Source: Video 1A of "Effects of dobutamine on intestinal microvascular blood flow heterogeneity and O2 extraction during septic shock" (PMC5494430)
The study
The authors induce fecal peritonitis in anaesthetised, ventilated female Landrace pigs, resuscitate them with fluids and norepinephrine plus either low fixed-dose dobutamine or placebo, and follow small-vessel blood flow in the gut and under the tongue alongside oxygen extraction.

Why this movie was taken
It is an example of intestinal microcirculation at baseline, after surgical preparation but before peritonitis or any test infusion. A handheld sidestream dark-field camera was applied to the jejunum through a surgical opening. The image is greyscale with no added dye; in this technique blood-filled vessels look dark because haemoglobin absorbs the light. The paper does not say whether 1A shows the mucosa (villi) or the serosa; the rounded fields containing fine dark vessels fit villi. Single panel, no printed clock or scale bar. Recorded sequences were 20 s each; the frame interval of this file is not stated. The whole view may shift with tissue or probe movement.

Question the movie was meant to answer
What is blood flow like in the small intestinal vessels at baseline, and does it differ from place to place?

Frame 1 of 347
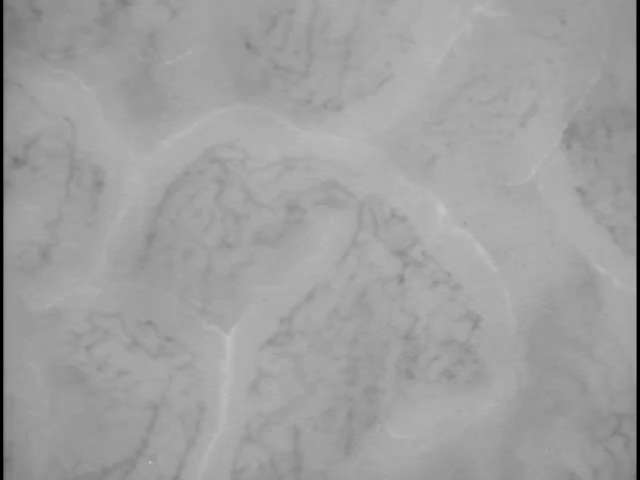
The jejunal mucosa most likely faces the camera here: broad villi packed side by side, each with a capillary network just beneath its epithelium. Red cells draw the vessels, because their haemoglobin absorbs the light; plasma and vessel walls stay invisible, so a capillary without red cells would vanish. The pale, vessel-free rim around each villus is probably the epithelial layer, and the bright lines where rims meet are probably the clefts between neighbours, perhaps holding mucus or fluid. One cleft runs on as a blind infolding, so the large central villus is folded: its two lobes share one outer rim, and vessels bridge them around the end of the infolding.

In mammalian villi generally, an arteriole runs to the tip and divides into vessels along the crests, which feed a capillary network that drains to veins near the base [PMC11476829]. Arteriolar tone sets how much blood enters, and oxygen extraction depends on how evenly red cells are shared among capillaries. The study asks whether sepsis and dobutamine alter that sharing; this recording supplies the pre-peritonitis reference.

At this moment, red cells fill branching, tortuous capillaries in several villi, most clearly in both lobes of the central one. The upper-right villus shows few distinct vessels, which could mean fewer filled capillaries or simply poor focus. A single frame shows filling but not flow, so speed and its evenness remain open.

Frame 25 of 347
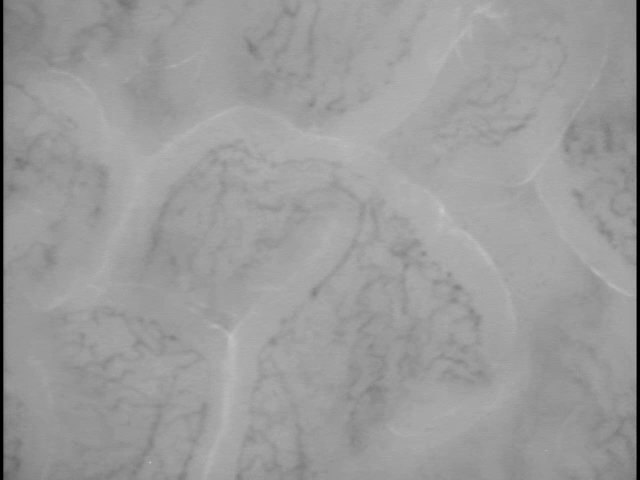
Red cells are now moving through the capillaries. Along the cleft-side margin of the large central villus, one capillary keeps its course, but the red-cell column inside it keeps rearranging. It began with a gap midway, filled to a nearly continuous line, and now has a dark column down to a dense clump, with only faint filling beyond. The villus borders barely move, so tissue motion cannot explain this. The pale stretches are probably plasma between trains of red cells, as happens where capillary branches divide red cells unevenly; a passing leukocyte could also leave a gap. Over the last few frames a column enters from the junction where this vessel meets its neighbours, and its front lies farther from the junction in each frame, so blood runs away from the junction. Before that, trains passed too quickly to follow singly.

The mesh elsewhere in this villus also changes in darkness from spot to spot, which fits uneven red-cell passage through many branches. The upper-right villus now shows a capillary network, but detail sharpened across the field early on, so this is clearer imaging rather than newly opened capillaries.

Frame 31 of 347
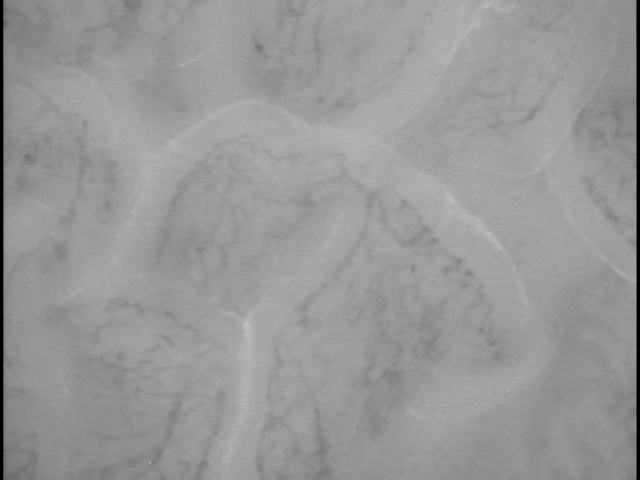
Red cells keep passing along the cleft-side capillary of the large central villus, away from the junction. The dense clump partway along it lies farther from the junction in each of the next three frames, so it is one travelling group of cells and not a succession of look-alikes. It slows as it nears the far part of the vessel, while a following column fills in behind it and the faint segment beyond becomes partly filled.

In the far-left villus, a long capillary along the margin facing the central villus now shows as a continuous line. Red cells may have refilled it; a local focus change is also possible, because the mucosa is moving.

The central villus has slid about one and a half times as far as its neighbours, so the tissue is deforming a little, probably from gut contraction, breathing or probe pressure. Beaded capillaries along the opposite margin still hold red cells, with no sign of lasting stoppage.

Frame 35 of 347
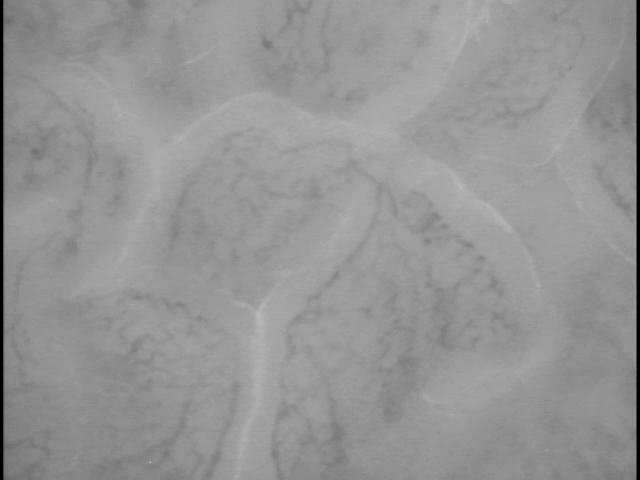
Red cells still occupy the capillary meshes, but this short interval separates vessel shape from flow. Along the outer margin of the large central villus, the dark beads largely keep their spacing and order while the tissue slides beneath the probe. They are therefore probably tight capillary bends, where light crosses more blood, rather than travelling clumps of red cells. Nearer that villus's rounded end, a finer mesh becomes easier to see; red cells may have filled more branches, but a slight change of focal depth as the mucosa moves explains it equally well.

In the cleft-side capillary, the earlier clump has moved on and a new dark stretch lies nearer the junction, as expected if another train is following it outward. A dense spot stays at almost the same place along the vessel, so cells probably slow or bunch there, or a bend contributes. All the villi slide the same way, but the central one moves about twice as far as the far-left one, so the mucosa is shearing, probably from breathing, gut contraction or probe motion.

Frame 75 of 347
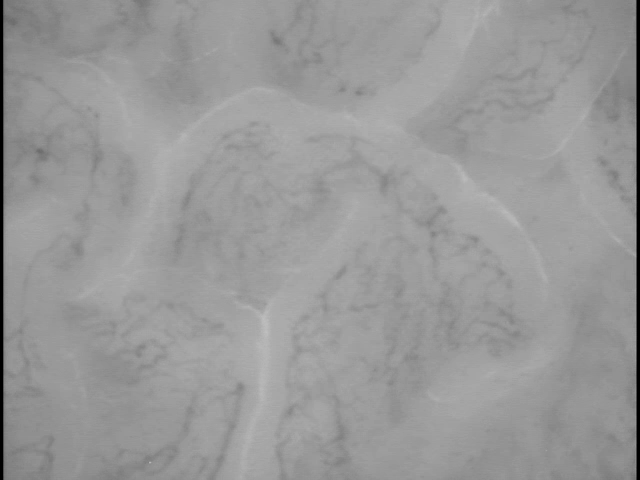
Red cells reach the cleft-side capillary of the large central villus in bursts, and the gaps between them arrive from upstream. The feeding vessel, which comes from the other lobe and rounds the end of the infolding, itself turns pale several times; one frame later the cleft-side branch and the branch toward the outer margin are both pale, and then both refill. A plasma gap in the shared supply explains this better than uneven division at the junction alone; its cause, such as a leukocyte or an upstream branch, is not visible.

Trains run away from the junction and slow on the way: cells cover the midway stretch at roughly half their speed near the junction, and the stretch beyond more slowly still. Slowing cells bunch, which probably explains why a dense midway segment keeps recurring, perhaps because side channels take part of the flow.

The outer margin of the other lobe carries its own trains, also away from the end of the infolding but several times more slowly. Even at baseline, then, neighbouring vessels differ in both filling and speed. The finer mesh now showing across the central villus also fits a change in focal depth, so it cannot be counted as recruitment.

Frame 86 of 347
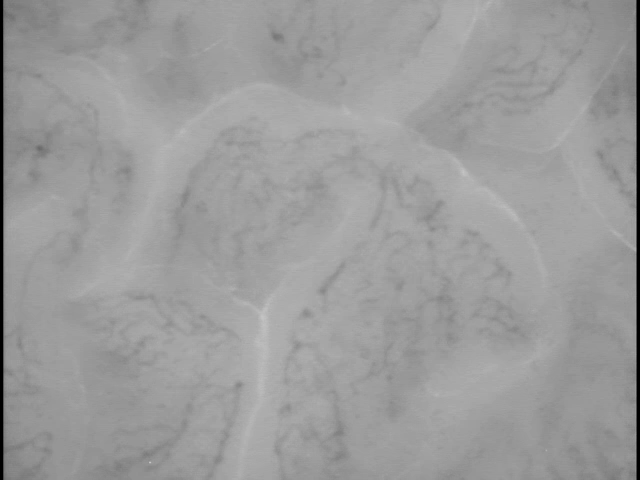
Red cells pass down the cleft-side capillary of the large central villus in separate trains, moving away from the junction. One column starts against the junction, then both its ends lie farther along, leaving a pale gap behind, while a shorter segment ahead of it also advances. A new column has since entered from the junction behind another isolated segment. The dense midway segment is a succession of trains, each bunching as it slows in the same stretch.

The gaps are clearest in the feeding vessel here. It pales twice about five frames apart, and each time red cells then fill it from its inner end in the other lobe to the junction before either daughter branch darkens. The gap next appears in both branches and moves along them, so it arrived as plasma, perhaps with a leukocyte, in the shared supply. From the same fork, a capillary along the top of the other lobe also refills away from the infolding. In villi generally an arriving arteriole divides into vessels along the crests [PMC11476829], so this fork is probably near the arteriolar end. The villus stays perfused, but its oxygen carriers arrive in pulses; whether arteriolar tone shapes them cannot be seen here.

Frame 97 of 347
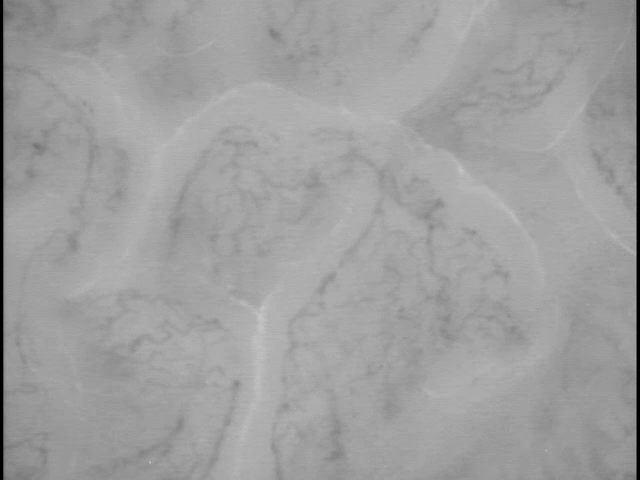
Red cell supply to the cleft-side capillary of the large central villus shifts from separate trains to a nearly continuous column. Early on, the column near the junction and the segment ahead of it again both advance away from the junction. The gaps then shorten, and red cells fill the vessel past its bend and along the cleft margin; it stays nearly continuous to the end of the interval, though its density is still uneven. Cells cross the midway stretch at about the same speed as before and the feeding vessel shows no deep gap in this period, so fewer plasma gaps are probably arriving from upstream.

A branch running inward from the outer-margin cluster also becomes distinct. Its dark segments travel toward the cluster, while red cells from the junction reach the cluster from the other side. Two streams therefore meet there, and the cluster is probably where this mesh begins to drain, not a source feeding the inward branch. Baseline delivery thus varies over time within one capillary as well as between neighbours, and a single frame would misjudge it.

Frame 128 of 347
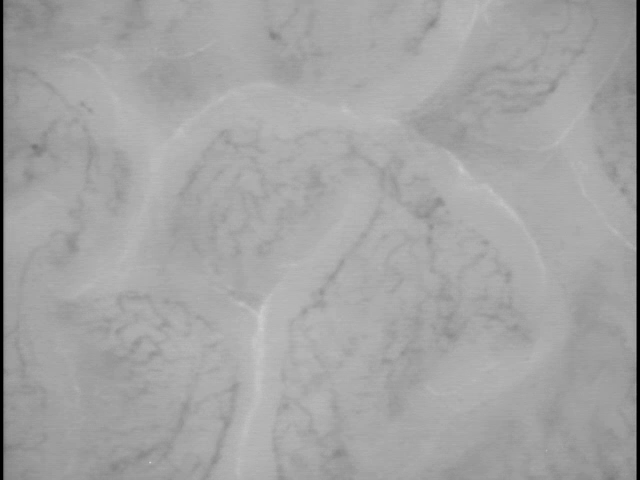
The cleft-side capillary of the large central villus returns to intermittent red cell delivery, so the near-continuous column was only a brief phase. Several trains cross it in this interval, each moving away from the junction; between them the column breaks up until one short, dense segment remains midway, and then a new column appears behind it. The line is almost whole again at the end. Deep gaps pass through the feeding vessel again, so this looks like plasma arriving from upstream rather than a capillary shutting down.

The midway segment recurs at nearly the same place, but it is not one group of cells. Successive trains slow and bunch in this stretch before moving on, and they slow further near the bend.

Nearer the base of the same villus, a looping capillary becomes distinct early and then fades somewhat. Red cells may have filled it, but focus could contribute. Along the outer margin of the other lobe, a long pale stretch moves slowly down the vessel and a dense column follows it, so slow-flowing capillaries are supplied in trains as well.

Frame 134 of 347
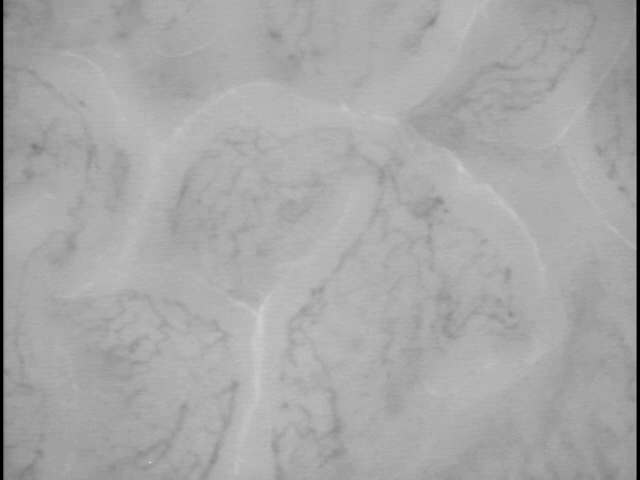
Red cells pass another train along the cleft-side capillary of the large central villus, and this one reveals a split in its path. The column draws away from the junction until an isolated dark segment remains midway; that segment then moves farther along, and red cells refill the stretch behind it. Just beyond the dense midway spot, red cells outline a small loop, probably two short channels that part and rejoin. They linger in this loop for most of the interval while the segment behind closes up on them, so cells slow and bunch where the channel divides.

Beyond the loop, a thin branch linking the bend with the looping capillaries near the villus base becomes traceable. It fills from the base end: a dense column there lengthens toward the bend frame by frame until the line is nearly continuous. Red cells in this branch therefore probably run toward the bend, so it looks more like a second inflow to the mesh than an outlet for the cleft-side supply. Some meshes blur while others sharpen, so focus could contribute, and this cannot be counted as recruitment.

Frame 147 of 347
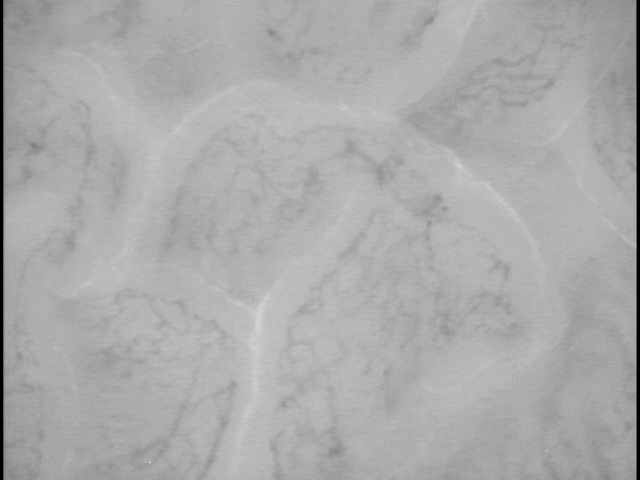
Red cells still reach the cleft-side capillary of the large central villus in trains. Its line thickens into a dense column through the midway stretch, breaks into separate segments, then ends as a thinner, beaded line. The recurring midway spot has largely faded while the vessel's course stays visible, so passing or bunched red cells make it more than a fixed bend does.

One gap pales the feeding vessel first and both branches a frame or so later. At the end, red cells darken the feeding vessel and junction again, yet the cleft-side branch and the link toward the outer-margin cluster are pale just beyond. This is another plasma gap entering both branches ahead of the next train. Short side channels also show briefly near the bend, suggesting the capillary sheds some red cells into the inner mesh, which would help explain why cells slow along it.

In the upper-right villus, the limb near its tip fades while several parallel capillaries stay dark. Detail in that villus does not soften meanwhile, so a gap in red cell supply is more likely than a change of focus. It is not evidence of recruitment.

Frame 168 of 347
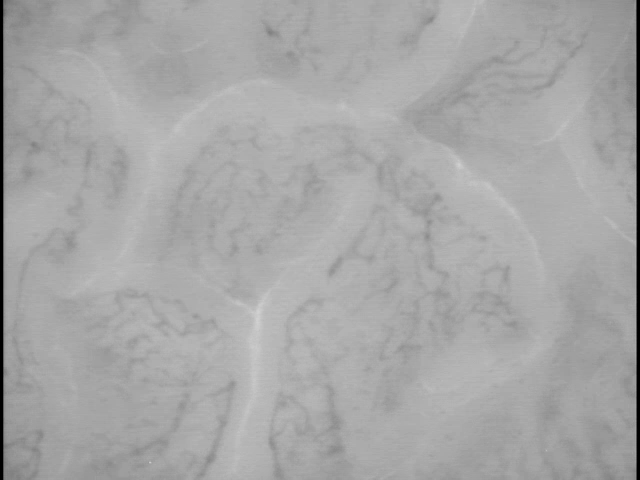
Red cells slow down in the cleft-side capillary of the large central villus. The line is well filled at first; gaps then pass through the feeding vessel, and the stretch behind a short, dense midway segment stays pale for several frames before a new column enters from the junction. The segment creeps on to the small loop, and the new column's front advances behind it. Cells now cross the midway stretch at roughly half their earlier speed, and slower still near the loop, so they pack into a dense tip.

The branch from the same junction toward the outer margin keeps about its usual speed, so a general fall in arteriolar inflow is unlikely. Resistance probably rose in or beyond the cleft-side branch. A slow leukocyte, nearly transparent here, could do this, as could crowding of red cells at the loop; neither can be identified. The pale stretch itself came from upstream, and slow flow prolonged it.

Just behind the tip, red cells outline a side channel running inward, so the mesh probably takes some of this supply. In the upper-right villus, the limb near the tip is visible again, so its earlier fading was not lasting closure.

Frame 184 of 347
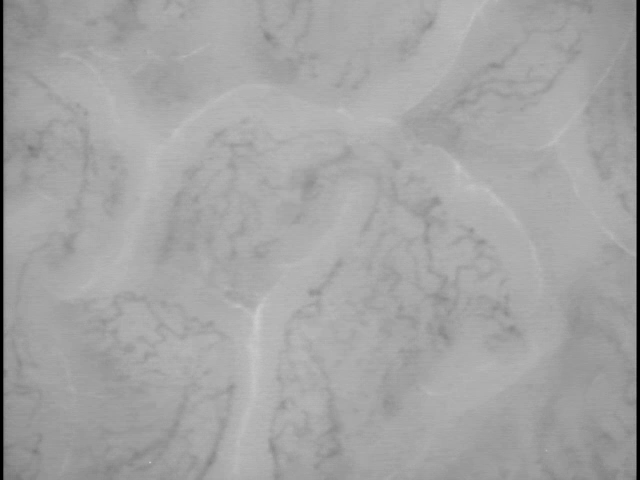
Red cells regain speed in the cleft-side capillary of the large central villus. The column with the dense tip first joins up with the junction and creeps to the small loop; after about half the interval, trains again cross the vessel in a few frames, and several pass before the end. Whatever slowed these cells, a leukocyte or crowding at the loop, was brief and left no lasting block.

Gaps continue to arrive through the feeding vessel. Red cells darken it and the junction while the branch is still pale just beyond, then extend into the branch, and the line becomes continuous, though thin. By the end the feeding vessel and junction have faded too, leaving separate segments downstream and a clump at the small loop, as a further gap enters from upstream.

The beads along the outer margin stay filled throughout, and more of their side loops become traceable, probably through focus. Nearly steady and clearly pulsed red cell supply thus coexist within one villus at baseline.

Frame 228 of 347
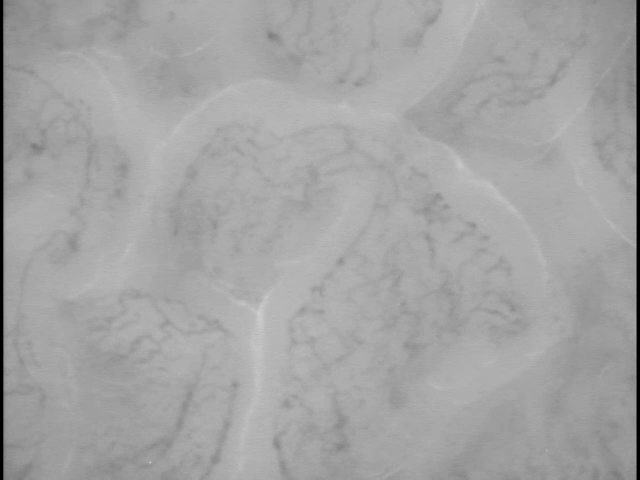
Red cells also arrive in trains in the separate villus across the cleft from the large central one. Its upper limb stays traceable, but the inner loop linking it to the deeper mesh is clear, fades while the limb beside it remains distinct, then reappears, and repeats this several times. Pale and dark stretches travel from the upper capillary down the loop into the mesh, so these are plasma gaps and red-cell trains passing, not closure or blur.

In the central villus, the feeding vessel and junction refill early, so the gap there was brief. Flow in the cleft-side capillary is mostly fast: the line is thin and nearly continuous, breaks to a dense midway segment, then refills, and it ends thin with dense spots midway and near the small loop.

The branch inward from the outer-margin cluster carries a dense column toward the cluster, with a pale stretch ahead of it, then becomes fainter while the margin's beads remain distinct. It probably drains the deeper mesh, so its fading means fewer red cells returning at that moment, or a loss of focus as the tissue moves.

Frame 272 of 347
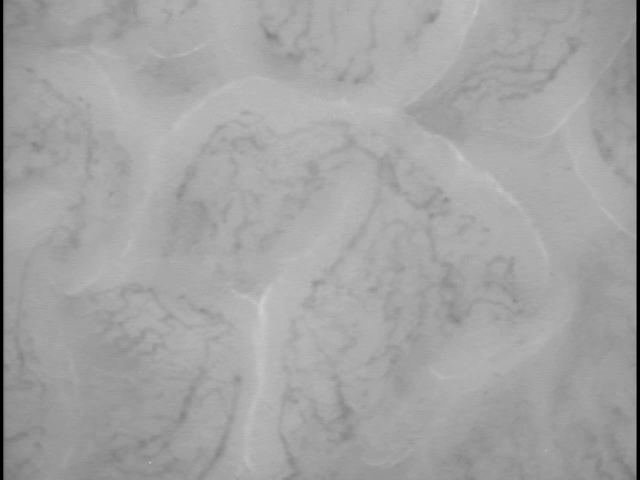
Red cells continue to arrive unevenly in time, and the villus across the cleft from the large central one shows where its gaps come from. Its upper capillary pales along with the top of the inner loop; a dense column then fills the upper capillary, and dark fronts run from it both along the limb toward the cleft and down the inner loop. Both paths therefore share one upstream supply. The limb and loop are often filled at different moments, but they do not consistently alternate, and cells need several frames to travel along them, so separate arrival of trains explains this at least as well as shifting division at the branch.

In the central villus, the cleft-side capillary becomes very faint while its junction stays dark. A dense column then appears midway and lies farther from the junction in the next view, moving slowly, before the line becomes nearly continuous again. The inward branch from the outer-margin cluster is dark again, so its earlier fading was not lasting. Some margin beads, which I treated as steadily filled, have now faded; fewer red cells or a changed focal depth could explain that.

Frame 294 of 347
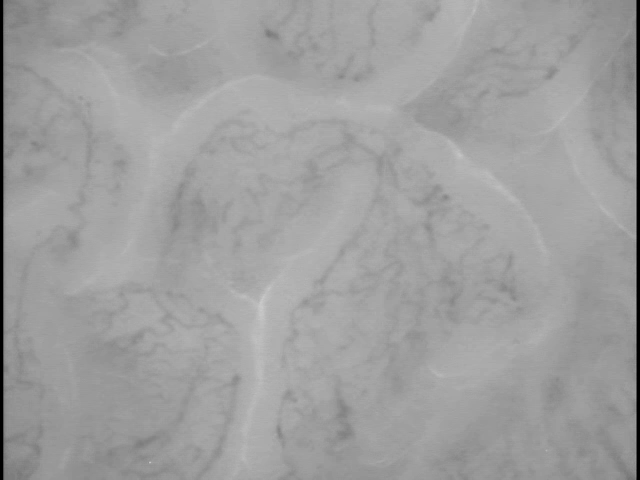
Red cells pass through the villus across the cleft in another cycle, and the order hints at their route. The inner mesh is well filled early, then pales while the limb nearest the cleft darkens. A dense column next fills the upper capillary and ends bluntly at the bend where the inner loop begins, with the deeper mesh still faint. That mesh then darkens as the upper column thins, and finally pales again while the loop stays clear. Red cells probably run from the upper capillary through the loop into the mesh, although unseen trains could pass between views. The capillary along this villus's cleft-facing margin stays traceable throughout, so a villus-wide pause in inflow is unlikely.

In the central villus, the cleft-side capillary goes from thin to denser and nearly continuous, and ends with its inward side channels outlined. The inward branch from the outer-margin cluster has faded again, as has the limb near the upper-right villus's tip. Uneven red cell supply or changing focus could explain both.

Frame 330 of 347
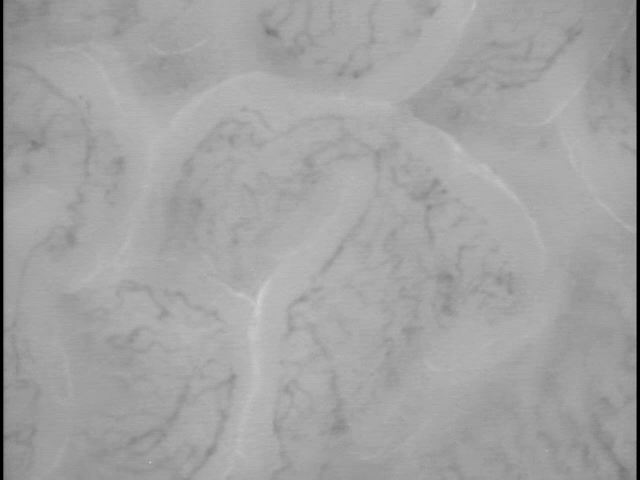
Red cells cross the cleft-side capillary of the large central villus in further trains. Separate dense segments give way to a column reaching past the midway stretch, while a thin branch between the bend and the villus base becomes traceable. Both then thin, leaving a short midway clump, before a new column fills to the bend and the branch is clear again. Their near-simultaneous filling does not show that one feeds the other: the direction in this branch cannot be read here, and earlier it filled from the base end toward the bend. A clearer way out is along the cleft margin itself, where dark and pale stretches move on past the bend, away from the junction.

In the villus across the cleft, red cells gather near the bend as the limb closest to the cleft fades. That limb then refills while the inner loop stays faint, as trains running from the upper capillary reach the two paths at different moments.

The limb near the upper-right villus's tip has darkened again, so its fading was not lasting closure. Baseline supply remains patchy, but the pauses visible in these capillaries are followed by refilling.

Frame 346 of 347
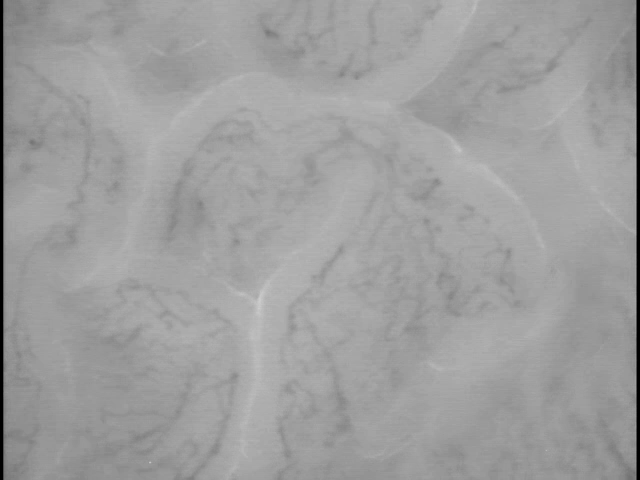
Red cells now pulse through the branch inward from the outer-margin cluster, and they are running toward that cluster. Faint at first, the branch has dense clumps at its far end, near the mesh of the villus's rounded end; these join into a long dark column that climbs frame by frame to the outer-margin cluster and merges with it, leaving a beaded line behind as finer mesh around it becomes traceable. The travelling column rules out focus as the main cause. Red cells coming from the junction reach the same cluster from the opposite side, so the cluster is probably a collecting point that drains this lobe.

The cleft-side capillary goes from a nearly continuous column to one dense midway segment with a pale stretch behind it, again fitting a train followed by plasma, although slight blur at the end exaggerates the gap.

In the villus across the cleft, the limb nearest the cleft briefly ends in a clump, fills to the margin, then fades while the inner loop stays clear, as trains reach the two paths at different times.

Baseline supply therefore differs between neighbouring capillaries and from moment to moment, without visible lasting stoppage in the capillaries followed here.

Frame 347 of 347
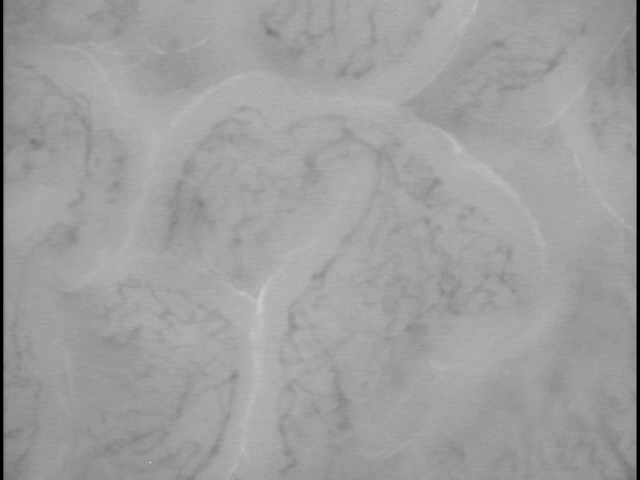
Red cells occupy the cleft-side capillary of the large central villus almost from the junction to the midway stretch, with only a short plasma-like gap ahead of the dense segment. Between these two consecutive frames, that segment's trailing end moves away from the junction by nearly half the segment's length, the usual pace midway. The column behind it now reaches much farther. Cells near the junction travel about twice as fast as those midway, so a following train could have advanced this far in one frame; the preceding frame is slightly soft, so blur may have exaggerated the change, but it need not be the main cause.

The thin branch toward the villus base pales near the bend but stays dark lower down, so its red cells are unevenly spaced too. The limb near the upper-right villus's tip breaks into spots, from red cell gaps or blur.

The recording thus closes with capillaries still supplied but unevenly, a reference for later sepsis. Absolute flow, arteriolar tone and oxygen extraction cannot be read from it.

